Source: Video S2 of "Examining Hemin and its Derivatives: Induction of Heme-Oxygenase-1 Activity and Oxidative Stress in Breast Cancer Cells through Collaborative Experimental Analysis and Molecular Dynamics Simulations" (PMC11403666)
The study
The authors treat cultured MDA-MB-231 triple-negative human breast cancer cells with hemin (iron(III) protoporphyrin IX chloride), a hemin-tyrosine conjugate or a hemin-styrene conjugate, and examine cell migration, heme oxygenase-1, apoptosis markers, mitochondrial function and reactive oxygen species.

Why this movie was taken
It is one of a set of gap-closure ("scratch") movies comparing untreated cells with cells given each compound at 4 or 8 μM. Here the cells receive 4 μM hemin in serum-free RPMI medium. Cells were seeded in a 24-well plate around a silicone insert; removing it after 24 h left a cell-free gap, seen as the dark vertical band between two cell sheets. Single panel, greyscale; no fluorescent label is described for this assay. Imaged hourly on an IncuCyte system; the printed clock runs from 0 h to 23 h. Scale bar 800 µm; field 2.75 x 2.44 mm.

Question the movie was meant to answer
How do the cells at the gap edges behave, and does the gap area change over about a day in 4 μM hemin?

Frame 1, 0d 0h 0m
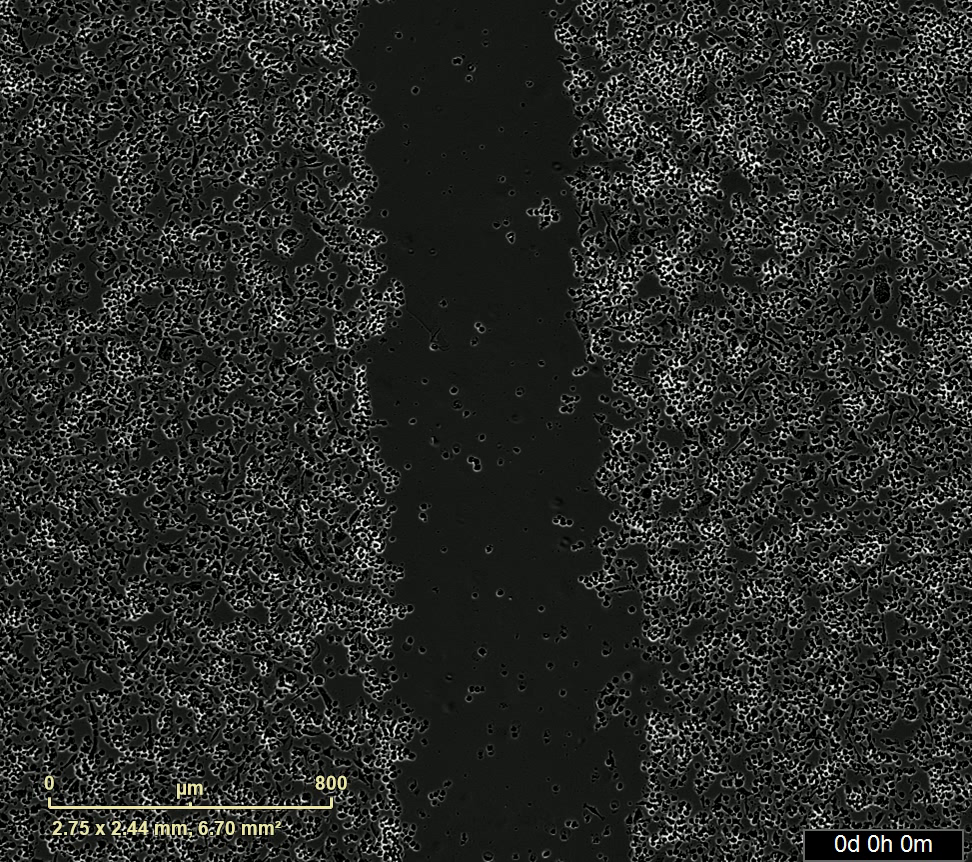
These are MDA-MB-231 cells, a mesenchymal-like triple-negative breast cancer line known from other work to have little E-cadherin. They usually migrate as loosely associated individuals, pushing actin-rich protrusions forward, gripping the substrate through integrins and contracting the rear with myosin. A free edge gives them open substrate to enter. Serum-free medium should limit proliferation, making any closure mainly a readout of spreading and migration, and it removes serum proteins that would bind hemin. In other studies of this line, hemin raises heme oxygenase-1 and blocks nitric-oxide-driven migration (PMC10580390). Heme also promotes degradation of the pro-metastatic factor BACH1 in lung cancer cells, though BACH1 stability in triple-negative cells appears independent of NRF2 and heme oxygenase-1 (PMC12130529), so that route is uncertain here. Excess heme is oxidatively toxic. The experiment asks whether 4 µM alters the cells' advance.

At time zero, the populations are separated by a gap roughly 550–700 µm wide, with ragged edges and a scattering of mostly rounded single cells and small clumps inside, probably dislodged when the insert was lifted. Most cells in the sheets are compact and rounded with bright phase halos, suggesting weak spreading; only a minority are elongated, and small bare patches remain between clusters. Crowding, insert removal or medium change could explain the rounding, so it cannot yet be attributed to hemin. No directed advance can be judged from one frame.

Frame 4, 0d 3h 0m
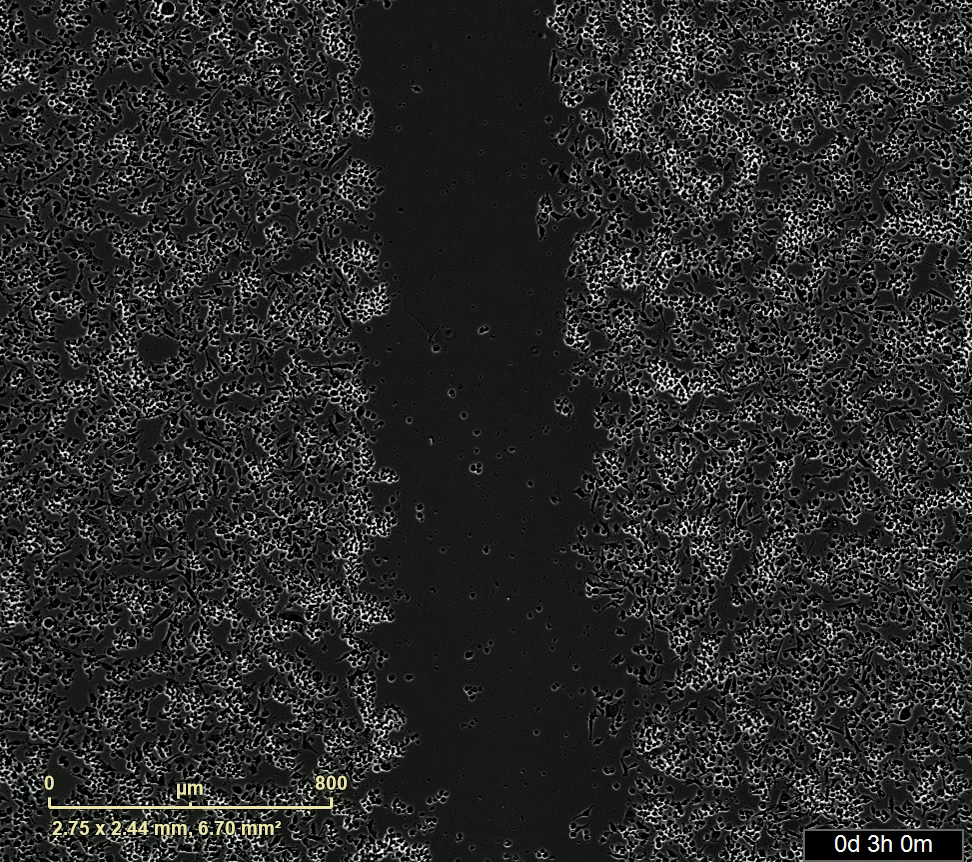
The sheets are reorganising internally, and only the right one has gained any ground after three hours. Mean gap width falls slightly, from about 570 to 550 µm: the right front moves out by some 30–50 µm along much of its length, while the left front slips back by up to 30 µm in its lower half. The edges have become scalloped: knots of rounded cells have gathered along the left front, with recesses between them slightly further back than before. Within both sheets, cells have drawn into tighter clusters and opened bare patches, with more spindle-shaped cells between them. The cells are therefore motile and contractile, but their movement is mostly local rather than directed into the open space. Cell-cell pulling that outcompetes weak substrate adhesion could explain this.

Part of the right-hand gain comes from cells already lying ahead of it. A small clump just off the upper right edge has spread and elongated, meeting neighbouring edge cells, so spreading on the exposed surface is possible. Several loose cells in the gap have disappeared, probably having floated away. Persistent rounding makes brief handling stress a less complete explanation, but serum deprivation or crowding could still act, and hemin's contribution needs the untreated control.

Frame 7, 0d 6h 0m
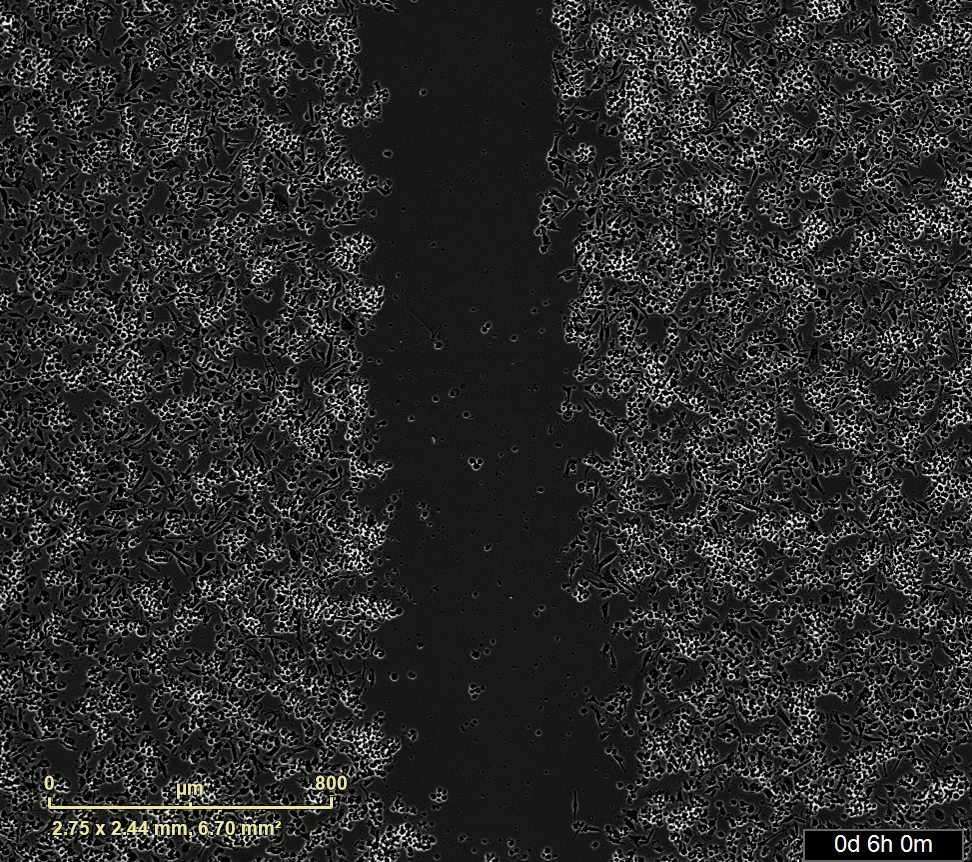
More cells are adhering and polarising, but this has not yet become a collective advance: after six hours the gap is still close to its starting width. Spindle-shaped cells are now more common within both sheets, and rounded clusters keep dissolving and re-forming nearby. Many cells can therefore still build protrusions and grip the substrate, which argues against 4 µM hemin having broadly disabled the motility machinery so far.

The right front is becoming looser. Elongated cells extend a few tens of micrometres ahead in places, while bare patches open just behind the front higher up, so some edge cells are partly separating from the sheet. This suits a line with weak cell-cell junctions, but the front has little coordinated push. The left front remains mostly knots of rounded cells. Most loose cells in the gap also stay round, so poor attachment or low viability probably limits them, rather than crowding.

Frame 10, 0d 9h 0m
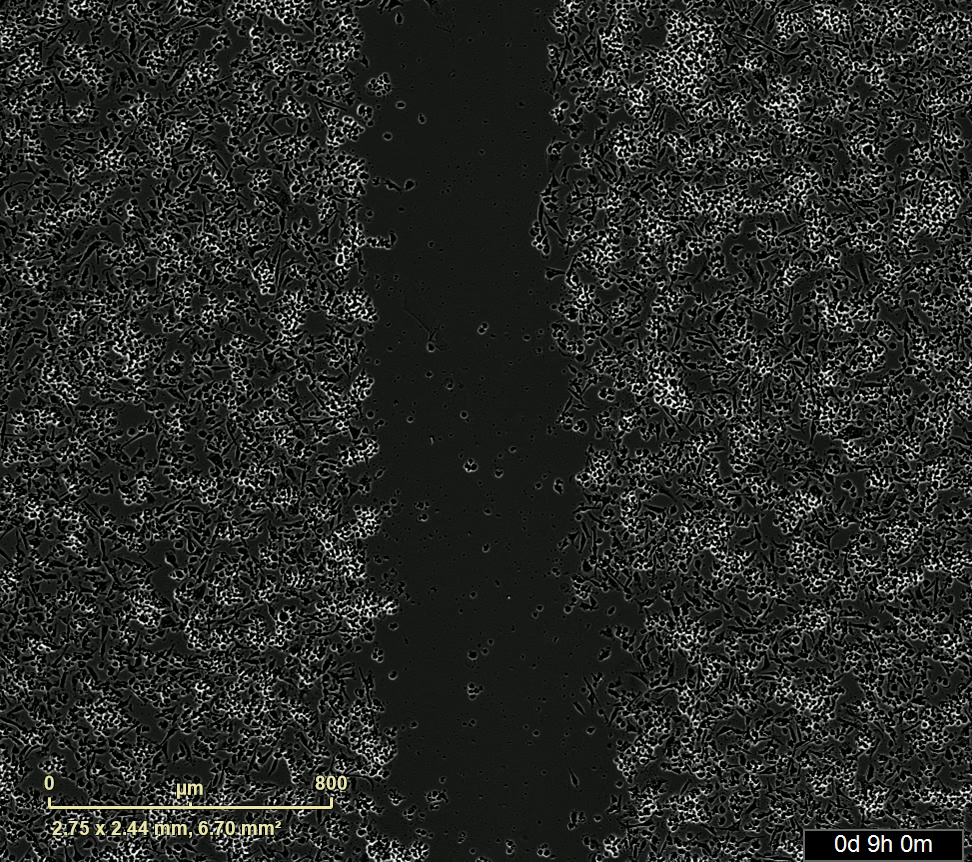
The cells are spending most of their motility on rearranging within the sheets, with only small, uneven gains at the edges. More of them are spindle-shaped, and rounded clusters break up and regroup within an hour or so, so adhesion and contractility remain active at nine hours. The right front has partly filled its recesses in the middle and lower stretches, by perhaps tens of micrometres, and the bare patch behind its upper part has been reoccupied. The loosening I described there was therefore temporary rather than the start of dispersal.

On the left, a few cells, one elongated, now lie just ahead of the upper front, but the knots behind them have barely moved and the overall gap remains close to its earlier width. Filling of internal spaces probably takes up much of the local movement, while weak cell-cell coupling limits any coordinated push. Serum deprivation could produce the same pattern, so hemin's contribution is unresolved.

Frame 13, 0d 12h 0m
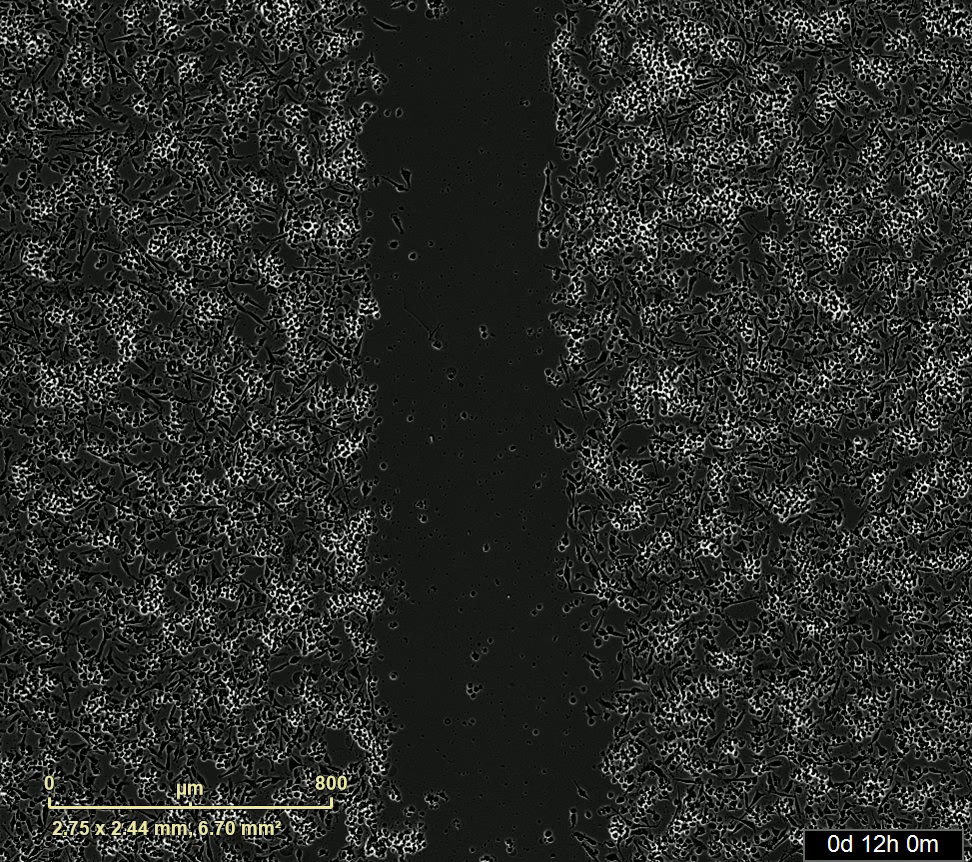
At twelve hours the cells are still motile but remain largely confined to the original sheets; the gap averages about 520 µm, only some 50 µm less than at the start. Nearly all of that gain is on the right, whose front has advanced by tens of micrometres in the last three hours where middle and lower recesses filled. Scattered spindle cells already lying ahead of the lower front stay near where they were while the sheet behind closes up on them, so this part gains by filling in rather than by pushing a leading edge outward. On the left, some protruding knots have loosened or drawn back, leaving a straighter margin with no net gain. Ahead of the upper left front, a small protruding group has come apart into a spindle cell and rounded cells, yet these scouts have not travelled far or drawn followers.

Along the upper right front, several cells now lie stretched parallel to the edge rather than pointing into the gap. They can elongate, so persistent outward polarity may be what is lacking; a residual insert boundary or tension along the edge could also orient them. Inside the sheets, clusters and bare patches keep exchanging places. A loose clump in the gap has disappeared, consistent with weak attachment. Hemin's contribution still requires the untreated control.

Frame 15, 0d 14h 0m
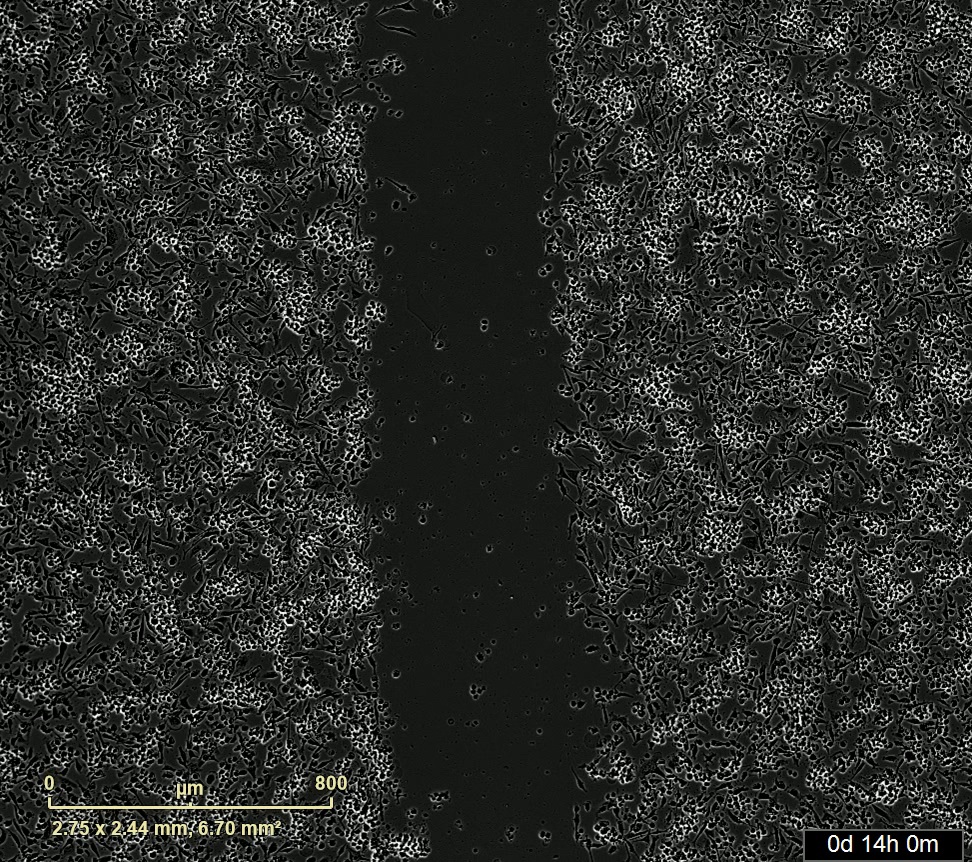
The cells keep moving without gaining ground: over these two hours the gap barely changes, while clusters and bare patches inside both sheets keep redistributing. Several rounded cells in the gap hold almost the same positions, so medium movement alone is unlikely to explain this turnover, although hourly frames cannot exclude poorly attached cells shifting on top of spread ones.

The cells stretched along the upper right front have partly given way within the first hour to shorter or rounded cells, so that alignment was not stable. Lower on the same front, a small group pushes slightly further out. On the upper left, a small knot of rounded cells now protrudes, spindle cells persist ahead of the sheet, and a bare patch behind the lower left front has largely filled. Edge cells can thus extend, but probably lose adhesion or outward polarity before gains accumulate. Low serum, weak cell coupling or hemin could each contribute.

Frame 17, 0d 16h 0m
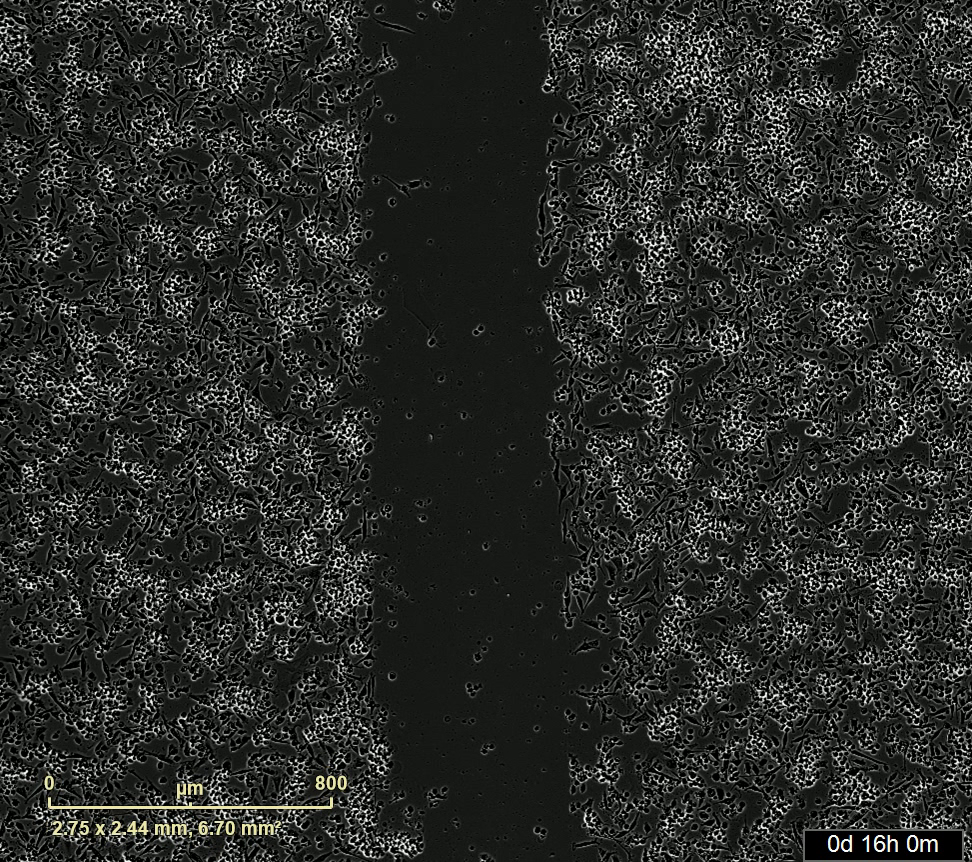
The right-hand edge cells are again stretching along the margin instead of entering the gap, which stays close to its 14-hour width. Slender cells line up end to end on the upper right front and again along its middle-to-lower stretch, where they partly close off a recess. Individual alignments are short-lived, as I noted, but their return along nearly the same line suggests a persistent cue, perhaps a residue or surface step left by the insert, or tension along the edge.

Bare space has opened just behind the middle of this front, so the cells there are not obviously held back by a packed sheet. They probably lack sustained outward protrusion or traction.

On the left, the protruding upper knot has loosened and the margin has gained little. The spindle-cell group ahead of it reaches perhaps tens of micrometres further out, showing that the exposed surface does permit spreading. Serum deprivation and hemin remain unseparated as causes.

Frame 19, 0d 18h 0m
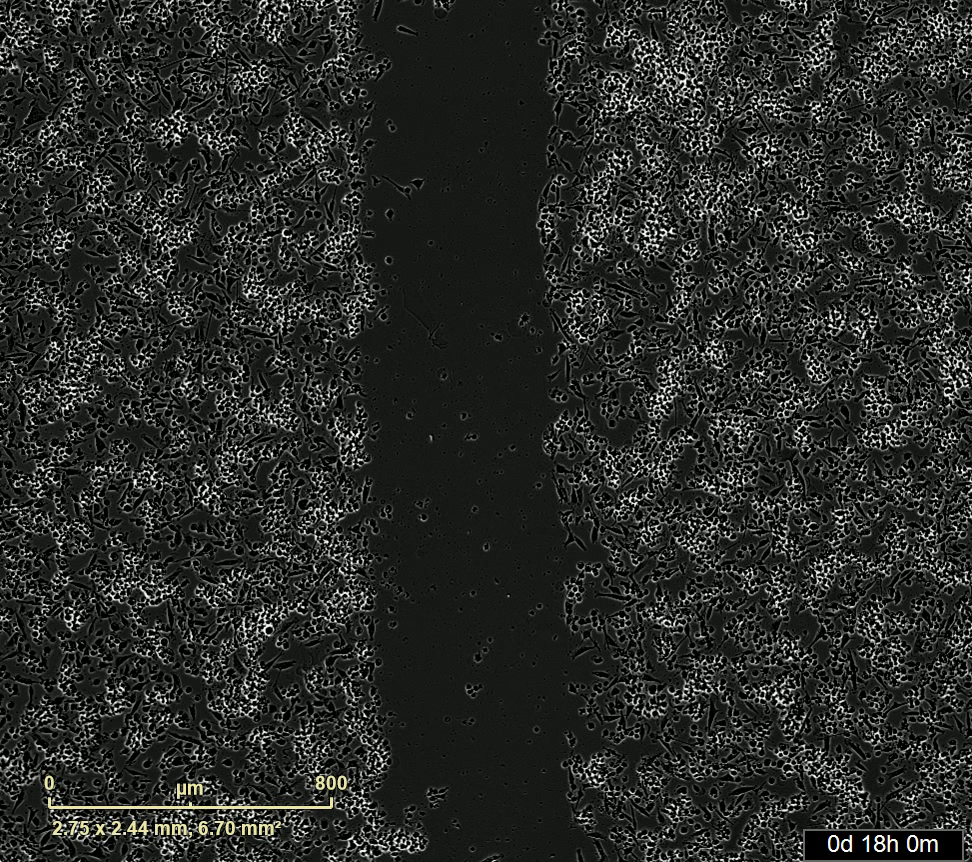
The cells still turn over their shapes and neighbours faster than they gain ground: at eighteen hours the gap is about 500 µm across, essentially its 16-hour width. The slender chain along the middle-to-lower right front lasts through the first hour, then breaks into shorter, rounder and differently oriented cells. That break-up frees cells from edge alignment without releasing an advance, so alignment alone is probably not what holds the front back. The bare space behind the middle of this front also remains partly open.

On the left, the upper spindle group has reshaped but its tip has not moved further, so the extension I noted at sixteen hours did not build into continued migration. Near the top, an isolated elongated cell, apparently the same one, shifts roughly 30 µm into the gap and shortens, mostly in the second hour. Individual locomotion therefore persists, but probably with too little outward persistence to move the margin. Low serum or hemin could cause this.

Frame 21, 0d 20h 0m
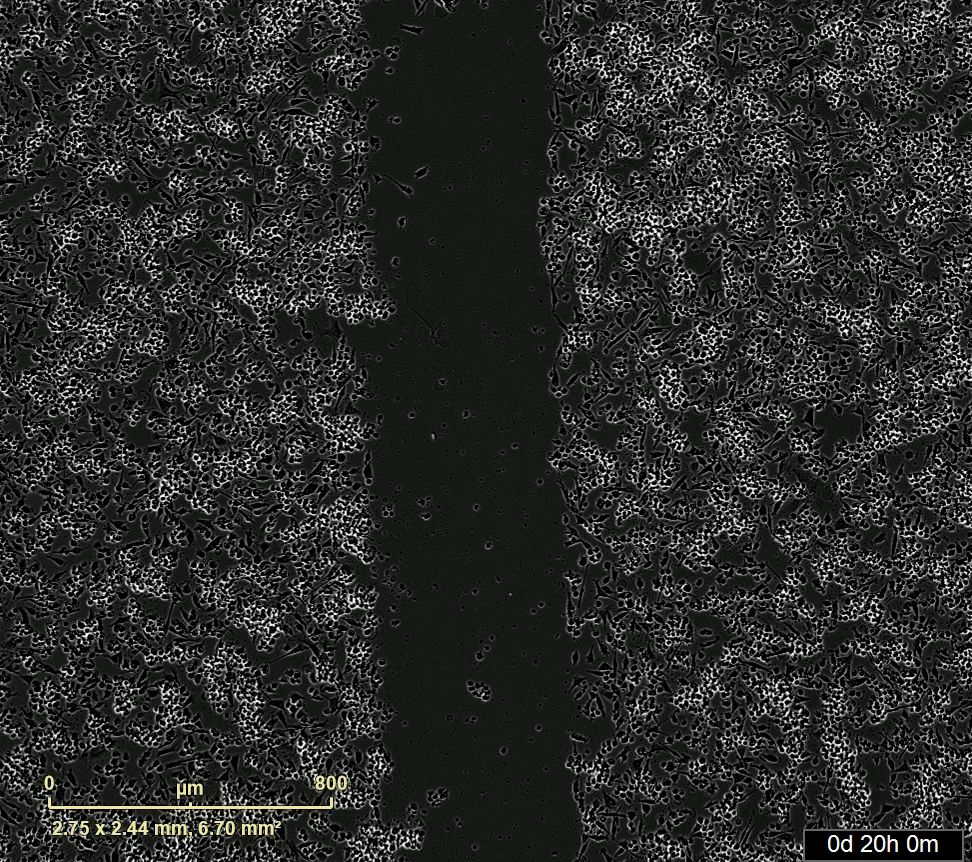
The cells still trade neighbours and fill internal space without closing the gap, which remains about 500 µm wide at twenty hours. On the right, cells reoccupy most of the bare space behind the middle of the front, largely in the second hour, while new patches open deeper in the sheet. This supports local redistribution rather than loss of motility. Slender cells again line the lower right margin, so the edge-parallel orientation keeps returning.

On the left, rounded cells gather into a short finger at mid-upper height during the first hour. A recess then widens just below it, so contraction or cell-cell pulling probably shapes this edge as much as outward crawling does. The upper spindle group separates slightly, with one cell ending a few tens of micrometres from its neighbour.

A loose clump in the gap gains several cells in the second hour. Drifting cells probably settled onto it; division would be an unlikely explanation at that speed. Low serum and hemin remain unseparated.

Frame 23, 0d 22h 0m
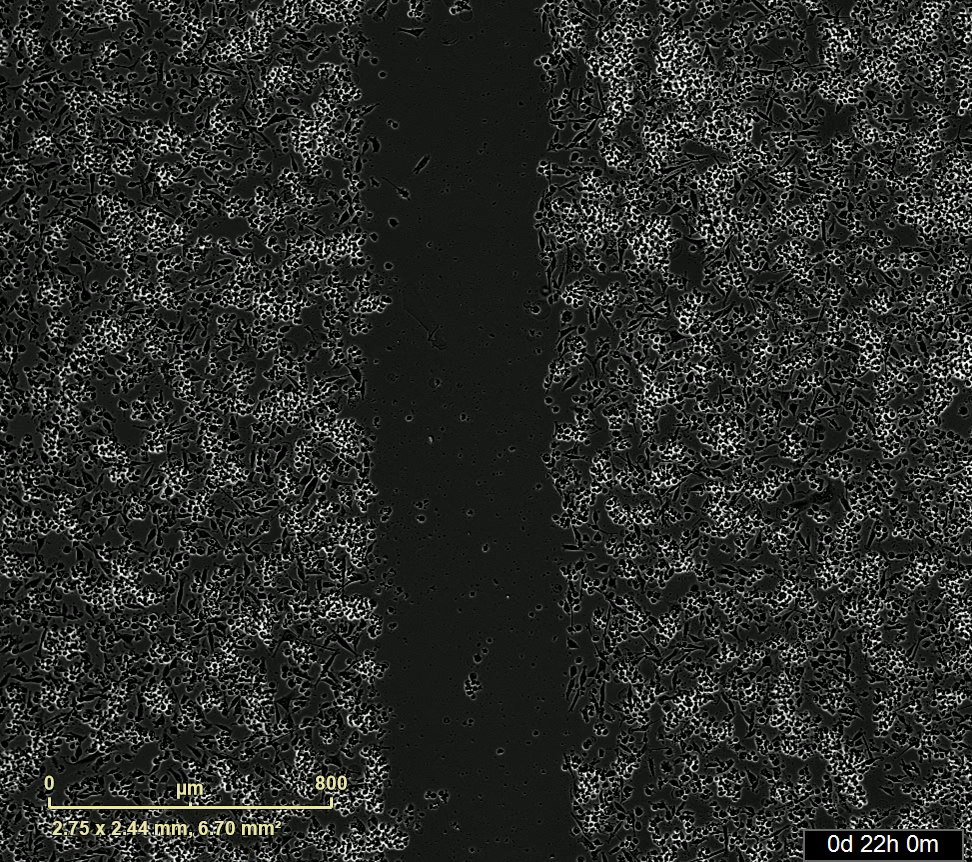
The cells are still redistributing locally rather than closing the gap, which stays near 490 µm at twenty-two hours. On the left, the recess below the rounded finger partly fills: a well-spread cell already bridges its base at the start, and knots of mainly rounded cells collect in it by the second hour, while the finger itself thins. Cells can thus move into bare substrate bordered by neighbours, yet they do not carry on into the open gap. Short-range contact, local density or simple rearrangement of the finger's own cells may explain this better than a response to the free edge, though this is a guess.

On the right, a large patch deeper in the sheet also mostly fills as others open elsewhere, one of them beside a large rounded cluster. Slender cells form a longer edge-parallel chain along the upper front by twenty-one hours, then partly break up, again without an advance.

The upper-left spindle cells hold roughly their positions, one with a thin process toward the sheet. Persistent turnover argues against general loss of viability, but cannot separate hemin from serum deprivation.

